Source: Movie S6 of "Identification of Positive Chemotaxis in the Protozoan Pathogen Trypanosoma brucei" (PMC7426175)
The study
Procyclic-form (tsetse midgut stage) T. brucei placed on semisolid agarose move collectively and form radial projections, a behaviour called social motility. The authors place E. coli on the same plate and ask whether and how the parasites' movement, as groups and as single cells, differs when bacteria are nearby.

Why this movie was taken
It gives a closer view than the whole-plate time-lapses, at the place where a parasite projection and a bacterial colony are near each other. The paper's parasites are T. brucei brucei 29-13 and its bacteria are E. coli DH5α, on 0.4% agarose in SM medium without antibiotics. Single greyscale panel, ×5 magnification; no fluorescent marker is mentioned for this movie and the contrast method is not stated. From the caption, the finger-like band from lower left is taken to be the projection and the large mass at upper right the colony. One image every 1 s, played at 5 frames per second (many file frames are repeats); no clock or scale bar.

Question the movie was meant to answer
What do the parasites in the projection, and the edge of the bacterial colony, do over time when the two are close together?

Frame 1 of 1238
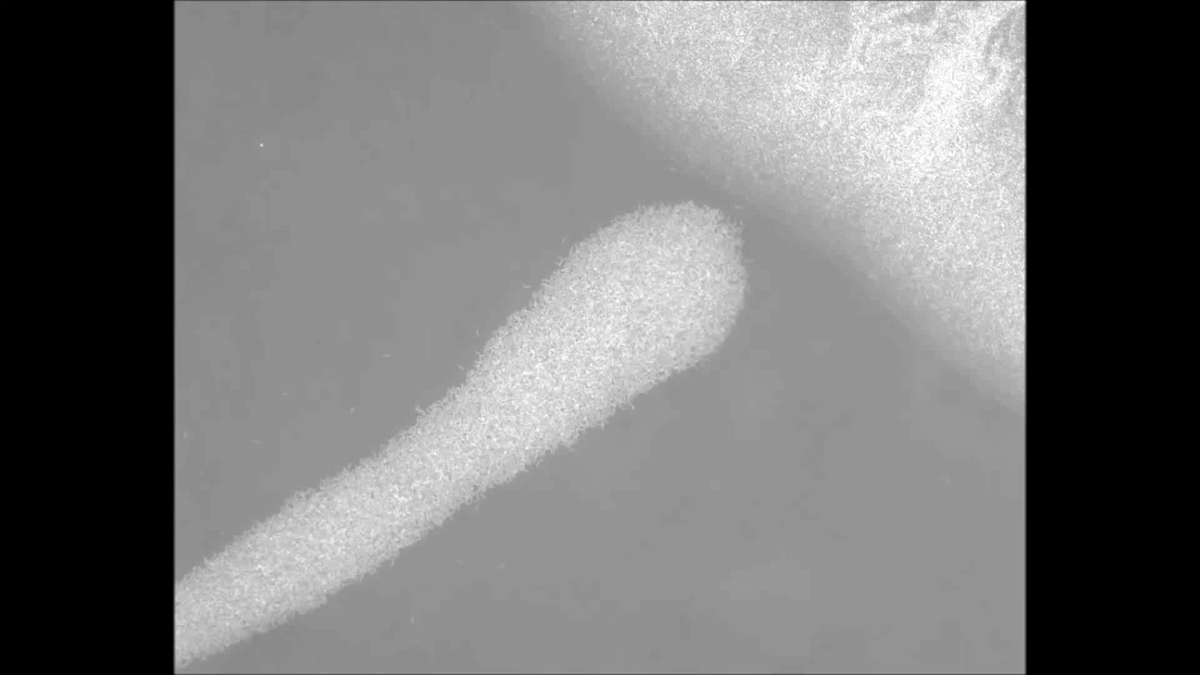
Procyclic *T. brucei*, the tsetse-midgut form, are elongated cells that swim by beating a single flagellum attached along the body. On semisolid agarose they gather in a thin fluid layer and advance as multicellular projections, individuals moving within the group while its front pushes outward. In other work this social motility depends on flagellar cAMP signalling, and projections turn away from one another, so the parasites evidently sense cues from outside the group. Here the neighbour is an *E. coli* colony, which grows by division and alters the medium through uptake and secreted metabolites. The experiment asks whether proximity changes the parasites' collective or individual movement, and whether the colony edge responds.

At the start, the parasites form one continuous, densely packed band whose rounded tip is broader than its stalk and faces the colony across a narrow strip of agarose, without visible contact. The swollen tip suggests that cells are accumulating at the front, though one frame cannot show their direction of travel. Single cells protrude along the band's margin and only a few lie outside it, so most remain with the group. The bacterial mass is dense inside and fades at its rim, probably because it thins or lies out of focus there.

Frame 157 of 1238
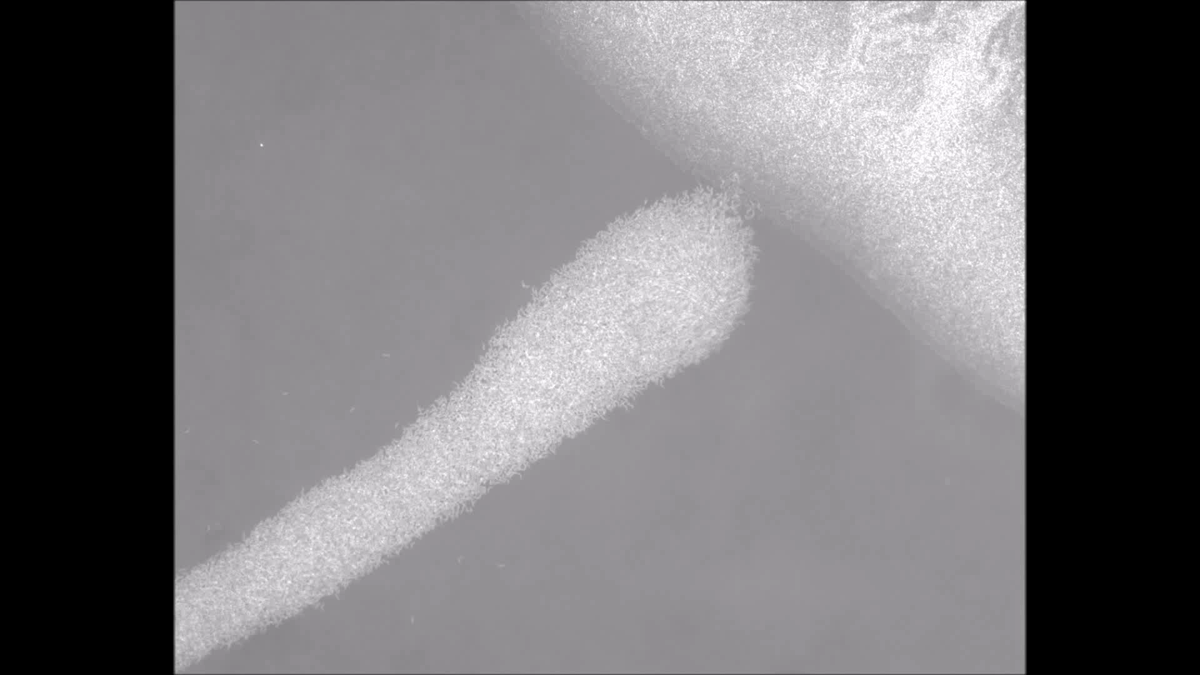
The parasites make first contact with the *E. coli* as individuals, while their packed front follows slowly. Within about 7 s a few lone cells are already turning and swimming in the gap, and some reach the colony's faint rim ahead of the group. The tip's smooth margin then frays, and by 26 s a loose cluster at the nearest corner touches that rim. The packed front itself has gained only about one cell length, and the stalk keeps its course. Procyclics swim at up to 20–40 µm/s in culture, far faster than projections advance (PMC7987620), so most flagellar motion is probably spent in local jostling, with cells held in by the group's fluid boundary.

The outreach is concentrated on the side nearest the bacteria, which fits attraction to a diffusible bacterial cue. Fluid bridging the gap, or simple outward pressure at an advancing tip, could also release cells there. Nothing suggests the avoidance seen between parasite projections. The colony rim shows no clear displacement, so a bacterial response is not yet established.

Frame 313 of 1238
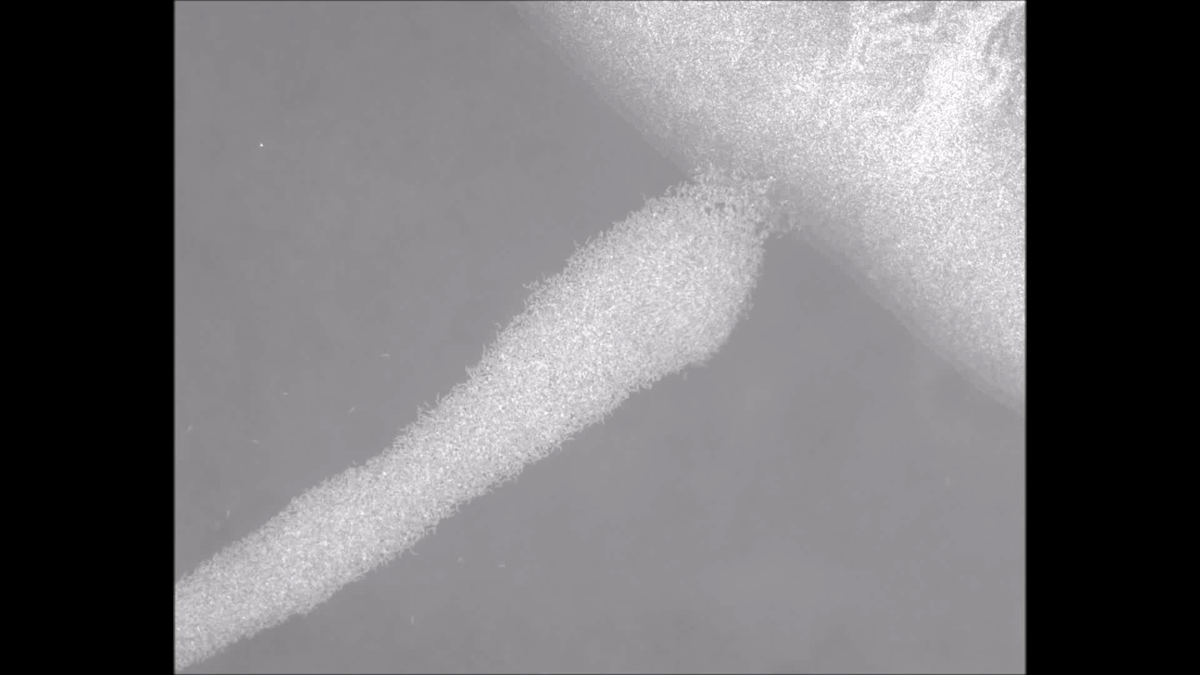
The parasites have turned the first outreach into a broad, continuous bridge, so the projection and the *E. coli* colony are now in contact. The loose cluster at the nearest corner widens gradually and spreads a short way along the rim in both directions. The packed head behind it begins to taper toward the junction, and small gaps open among cells at its base. Those gaps suggest that cells there are moving out or spreading apart faster than others refill the space.

The opposite side of the head keeps a compact margin, so this is local loosening at the contact rather than general dispersal. Attraction to bacterial products would explain it, but if the two fluid films have merged, flow or release from surface-tension confinement could also carry or free cells. The stalk stays dense and probably keeps supplying the front. Away from the junction the colony edge holds its position, and the crowded parasites hide any small change in the bacteria at the junction itself.

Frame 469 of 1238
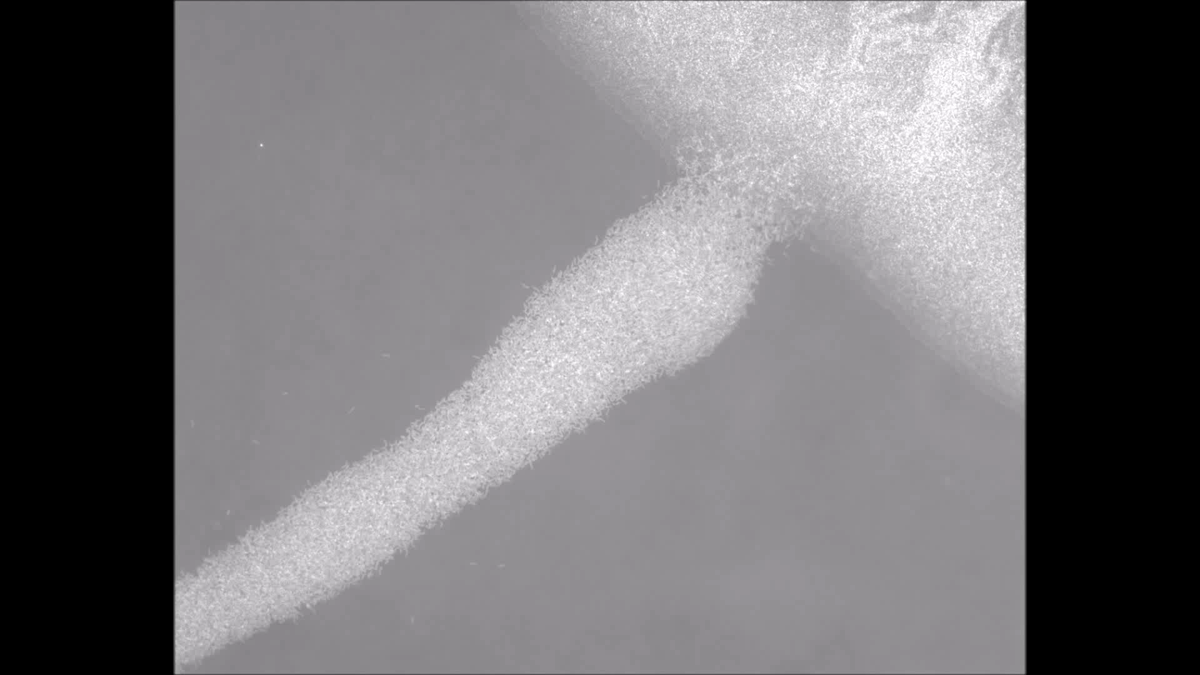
The parasites keep moving out of the packed head into the margin of the *E. coli* colony, where they spread as a loose, mixed population instead of rebuilding a compact front. Moving cells now reach about six cell lengths into the bacterial mass, nearly twice as deep as before, and farther along the rim in both directions, somewhat more on one side. The advance is gradual, without a sudden burst.

The discrete holes at the base of the bridge closed soon after they appeared, so cells did refill that space. By the end, finer gaps are scattered through a broader part of the head's front, while its far shoulder shrinks only slightly and the stalk stays dense. Continued resupply from behind, with cells separating at contact, fits this pattern.

Entry argues against contact avoidance, but attraction and passive spreading through a shared fluid film both remain possible. The colony edge away from the junction has not visibly moved.

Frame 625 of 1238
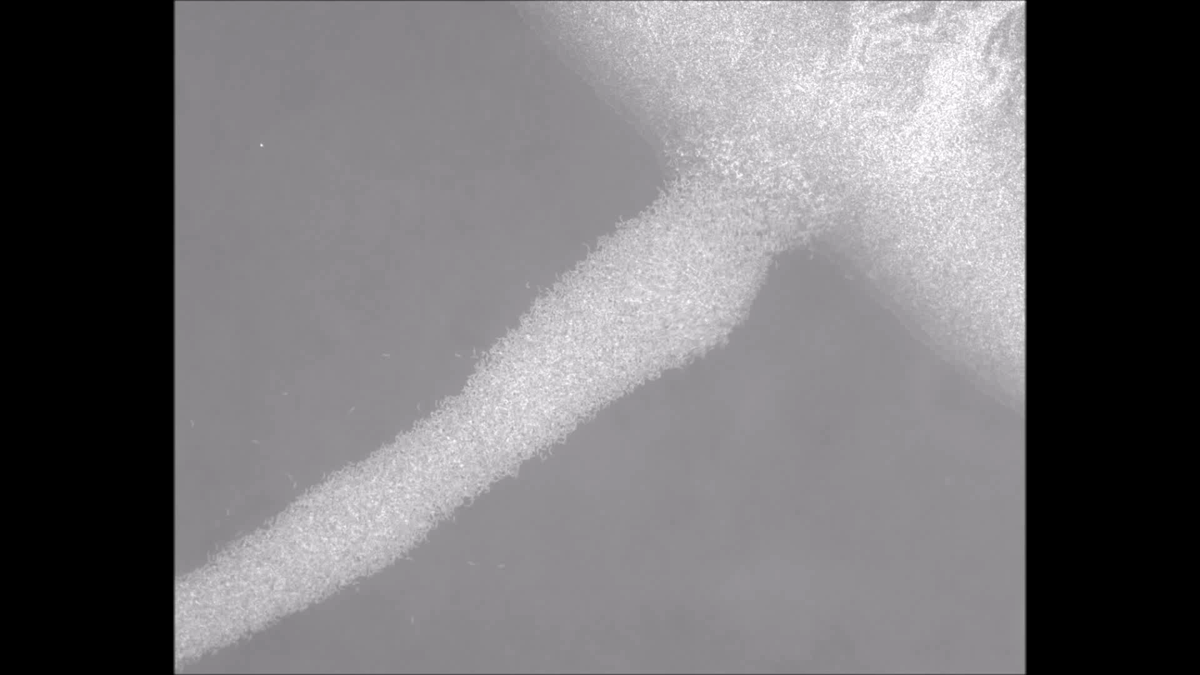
The parasites nearly double the area they occupy inside the *E. coli* margin over these 26 s, while the bridge thickens into a broad, nearly continuous extension of the band. The gaps scattered through the front of the head have largely filled, and the neck has widened along the colony rim. Over the same interval the head narrows by a few percent as its far shoulder draws in and its outline straightens toward the contact. This suggests that cells stored in the swollen tip are shifting into the neck faster than the stalk replaces them, although individual paths cannot be followed here.

Within the colony margin the parasites remain a coarse, speckled population that pushes both deeper and farther along the rim. The refilling weakens the idea of progressive loosening at contact: cells stay crowded up to the rim and separate mainly beyond it. Continued attraction fits this, but so does crowd pressure pushing cells through a wider shared fluid film. The stalk shows no clear thinning, and the exposed colony edge still holds its position.

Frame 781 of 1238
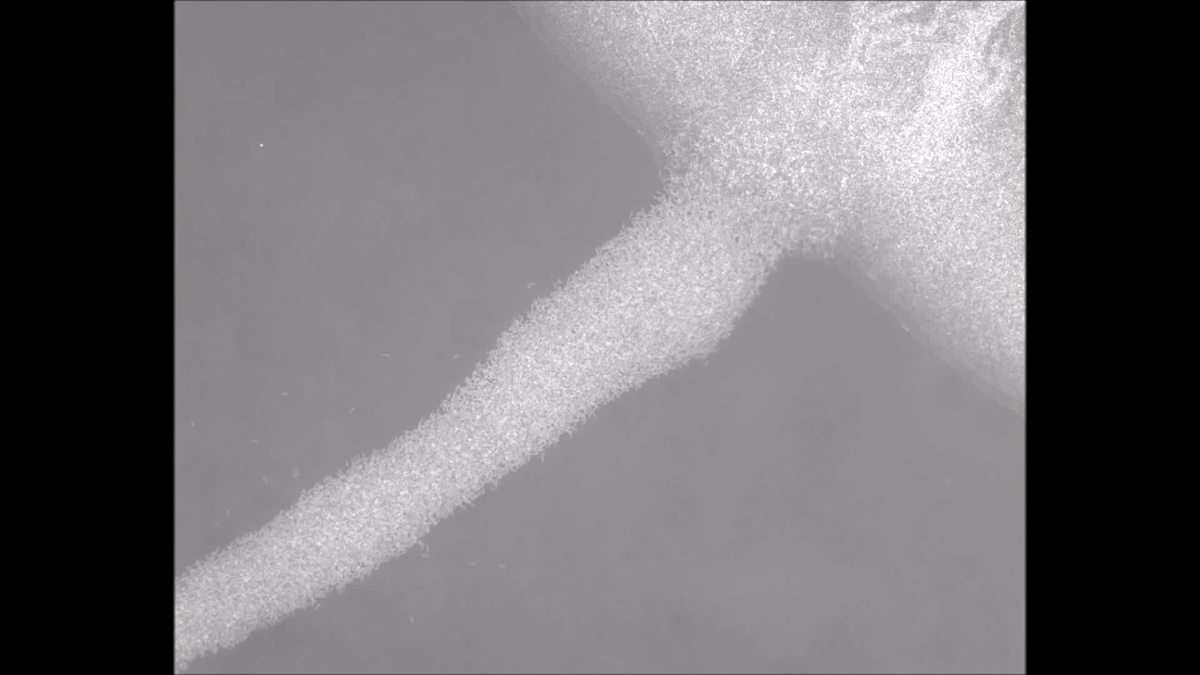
The parasites keep entering the *E. coli* margin steadily, with no new burst, and the zone in which they move inside the colony grows by roughly two-fifths in 26 s. It now reaches about ten cell lengths from the rim, and it lengthens along the rim mostly on the side of the head's far shoulder, where cells also fill the corner between neck and colony. The swollen head is losing its shape as that shoulder flattens further, so the outline runs more directly into the neck. Fine gaps in the neck come and go, so cells there are still being replaced.

The stalk keeps its width within its margin flicker, which suggests that much of the supply comes from cells stored in the head, with continuing replacement from farther back. Sustained entry after contact fits lasting attraction, but crowd pressure in a shared fluid film would look the same without tracked individuals. The parasites still do not retreat, and the exposed colony edge stays in place, giving no visible sign of a bacterial response.

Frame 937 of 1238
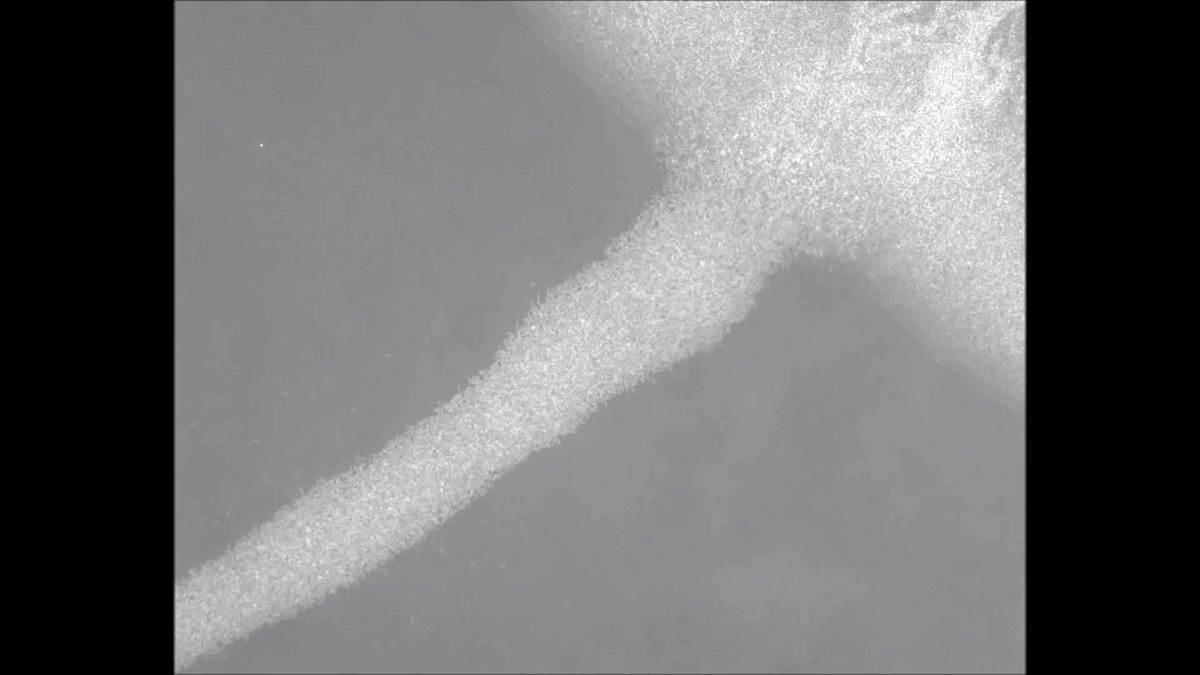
The parasites go on invading the *E. coli* margin while the form of their projection changes little. The zone of moving cells inside the colony grows by about a quarter, now mainly along the rim on the side of the head's far shoulder, where its edge gains two to three cell lengths; it deepens only slightly. Just inside the rim the parasites change place from one second to the next about as strongly as in the packed band, so they stay motile among the bacteria, although single paths cannot be resolved.

The head narrows a little more, while the stalk keeps its width within the flicker of its margin cells. Supply from behind therefore probably continues, with the head's store making up part of the outflow. The neck stays broad and crowded, without a lasting return of the early gaps.

Prolonged contact still brings no retreat, which argues against delayed repulsion. It does not separate attraction from crowd-driven flow. The exposed bacterial edge shows no displacement.

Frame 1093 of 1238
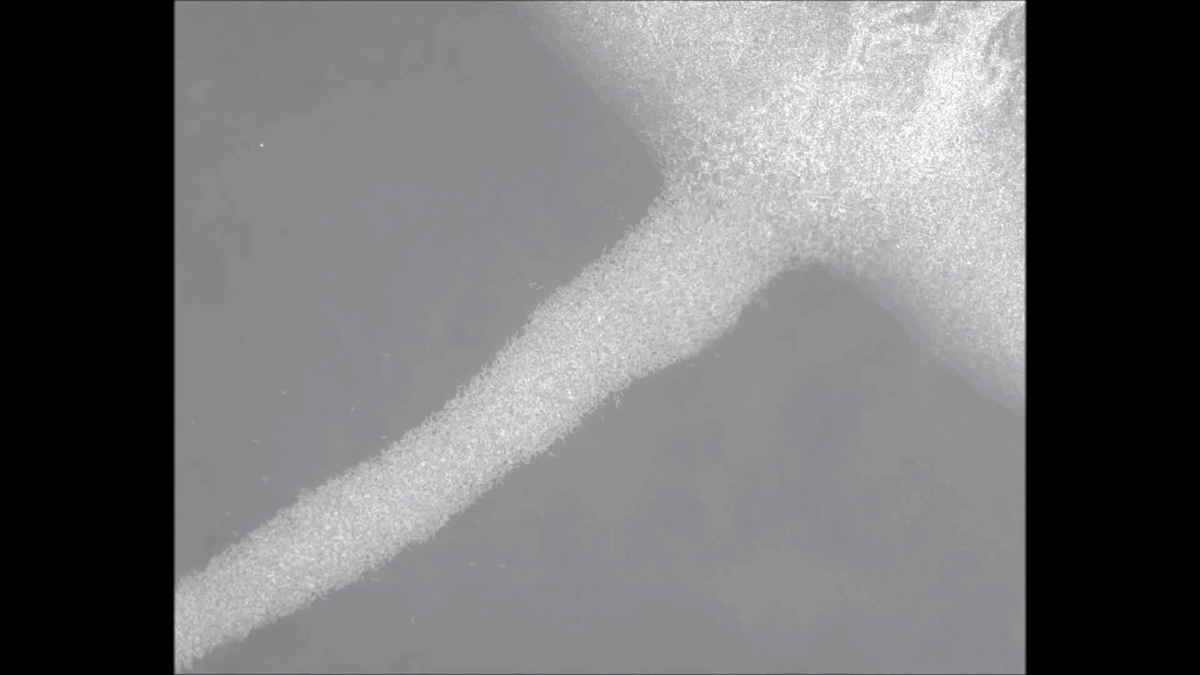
The parasites continue their steady passage into the *E. coli* margin and push deeper, so the zone of moving cells there grows by another quarter and reaches about twelve cell lengths from the rim. Both flanks of the head draw in slightly and gradually, which leaves a band of more even width running straight into the neck. The stalk behind shows no thinning beyond its usual margin fluctuations, so cells stored in the head are probably still draining while the rear largely keeps up supply.

The neck stays crowded, and the change from tightly packed cells to the coarse, mixed population still falls near the colony rim. That stable boundary suggests that cells separate on entering the bacterial film, whether through altered motility, more fluid or simply more room; bacteria lying beneath them may add to the coarse look. The parasites also gain about a cell length along the rim. They neither retreat nor rebuild a compact front, and the exposed bacterial edge stays in place.

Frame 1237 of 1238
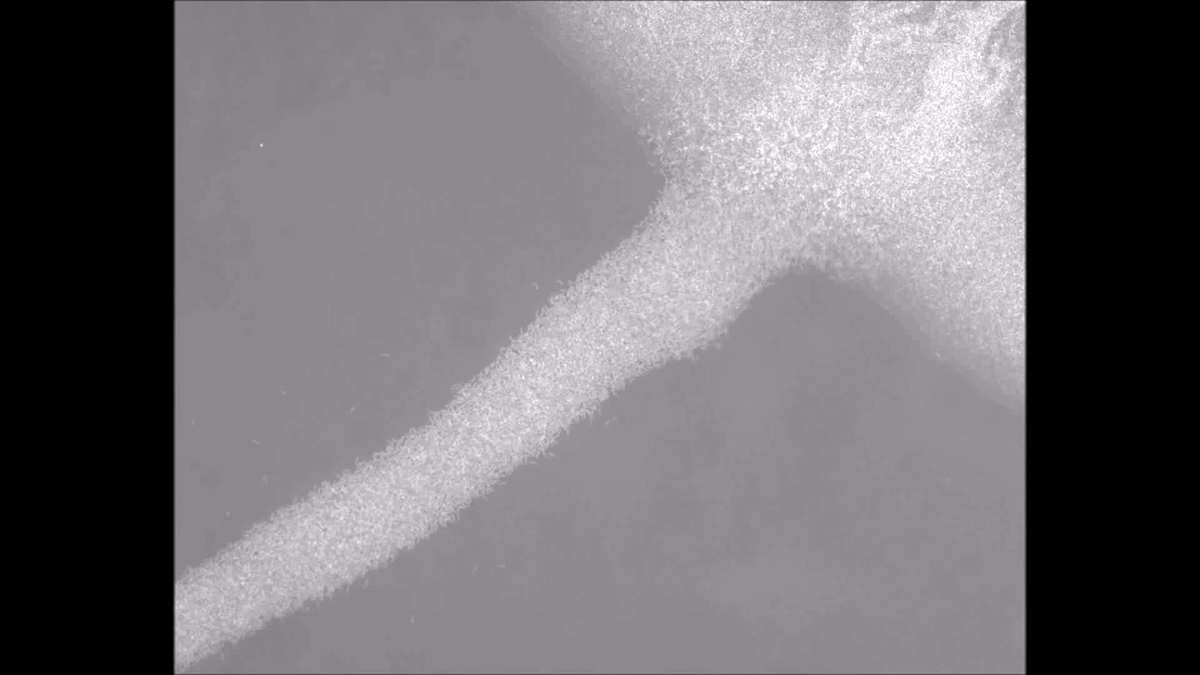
The parasites are still spreading into the *E. coli* margin when the recording ends, so the system has not reached a steady state. The zone of moving cells gains about another tenth in the last 24 s, and its edge creeps both deeper and along the rim. The head narrows slightly, while the stalk keeps its width within the usual flicker of margin cells. Some cells therefore probably still come from the head's reserve, and the rest from farther back. Just inside the rim, the coarse, mixed population looks a little denser at both corners of the neck, consistent with cells accumulating there.

Across the movie, the projection reached out, made contact and lost about a fifth of its head's width, while its cells came to occupy a fan about 13 cell lengths deep in the colony, without turning away. The early outreach on the bacterial side, before bulk contact, is the best evidence for attraction here; the later flow could be driven by crowding or shared fluid. The exposed colony edge stayed in place, so any bacterial response was too slow or too small to see here.

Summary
Procyclic *T. brucei* travel over agarose as a crowded group, probably held together by a shared fluid film. Individual flagellar swimming and group expansion then move the front. Each second's image is held for six file frames, so the movie covers about 206 s.

At frame 1 a swollen tip faced the *E. coli* across a gap of about three cell lengths. Lone cells crossed to the colony's faint rim within about 7 s, a loose cluster at the nearest corner reached it by frame 157 (26 s), and by frame 313 (52 s) the cells formed a bridge with transient gaps at its base. From then to the end a coarse population of moving parasites spread inside the rim without pause, to about 13 cell lengths deep and about 27 along the rim. The head meanwhile narrowed by about a fifth and the stalk by no more than a few percent. The area gained inside the colony is more than twice that lost from the projection, so the cells there are looser, or the stalk resupplied them, or both. Net transfer is inferred from these shapes, since individual paths were not resolved.

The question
The movie answers this partly. The parasites clearly approach, make contact and enter the colony margin, with no retreat (frames 1, 157, 313 and 625), and they are still spreading at frame 1237. This excludes visible avoidance over this interval.

Attraction is supported by outreach on the bacterial side before bulk contact, but this movie alone does not prove it: that corner was also nearest the colony, there is no bacteria-free control in the field, and merging fluid films could draw cells across. Elsewhere bacterial colonies are reported to act as attractants, and procyclics also move toward alkali (PMC8807625), so a pH gradient is one possible cue. Parasites inside the rim keep moving, but images one second apart cannot show whether single cells swim differently.

The exposed colony edge stays in place from frame 1 to 1237. Bacteria at the junction are obscured. In a companion whole-plate movie the colony bulges toward a projection only hours after contact, so minutes are probably too short to show a bacterial response.

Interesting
1. Six small, elongated objects beside the stalk, probably isolated parasites, stay put throughout. Another appears beside the stalk by about frame 325 and then stays, and one creeps less than two cell lengths while turning. Lone cells in the gap, by contrast, swim to the rim. Cells may be stranded where the surface is drier and free where the colony wets it. Fairly confident in the contrast, low in the cause; the fixed objects could be dead cells or debris. Test with viability dye and local wetting.

2. The swollen head narrows while the stalk barely thins. The tip may act as a reservoir released when two films join. Fairly confident in the shape change, low in the mechanism. Compare live bacteria, killed bacteria and a sterile fluid drop, with tracer beads and sparsely labelled parasites.

3. The change from packed to coarse texture stays near the colony rim (frames 625–1237), even as moving cells go ever deeper. Parasites may separate there because of a thicker film, altered motility or bacterial contact; the bacteria alone look about as coarse, so optical overlap could also create the texture. A ×20 companion movie shows individual cells separating at a colony edge. Moderate confidence in the separation, low in its cause. Image differently labelled parasites and bacteria, track single cells across the rim and measure film height.

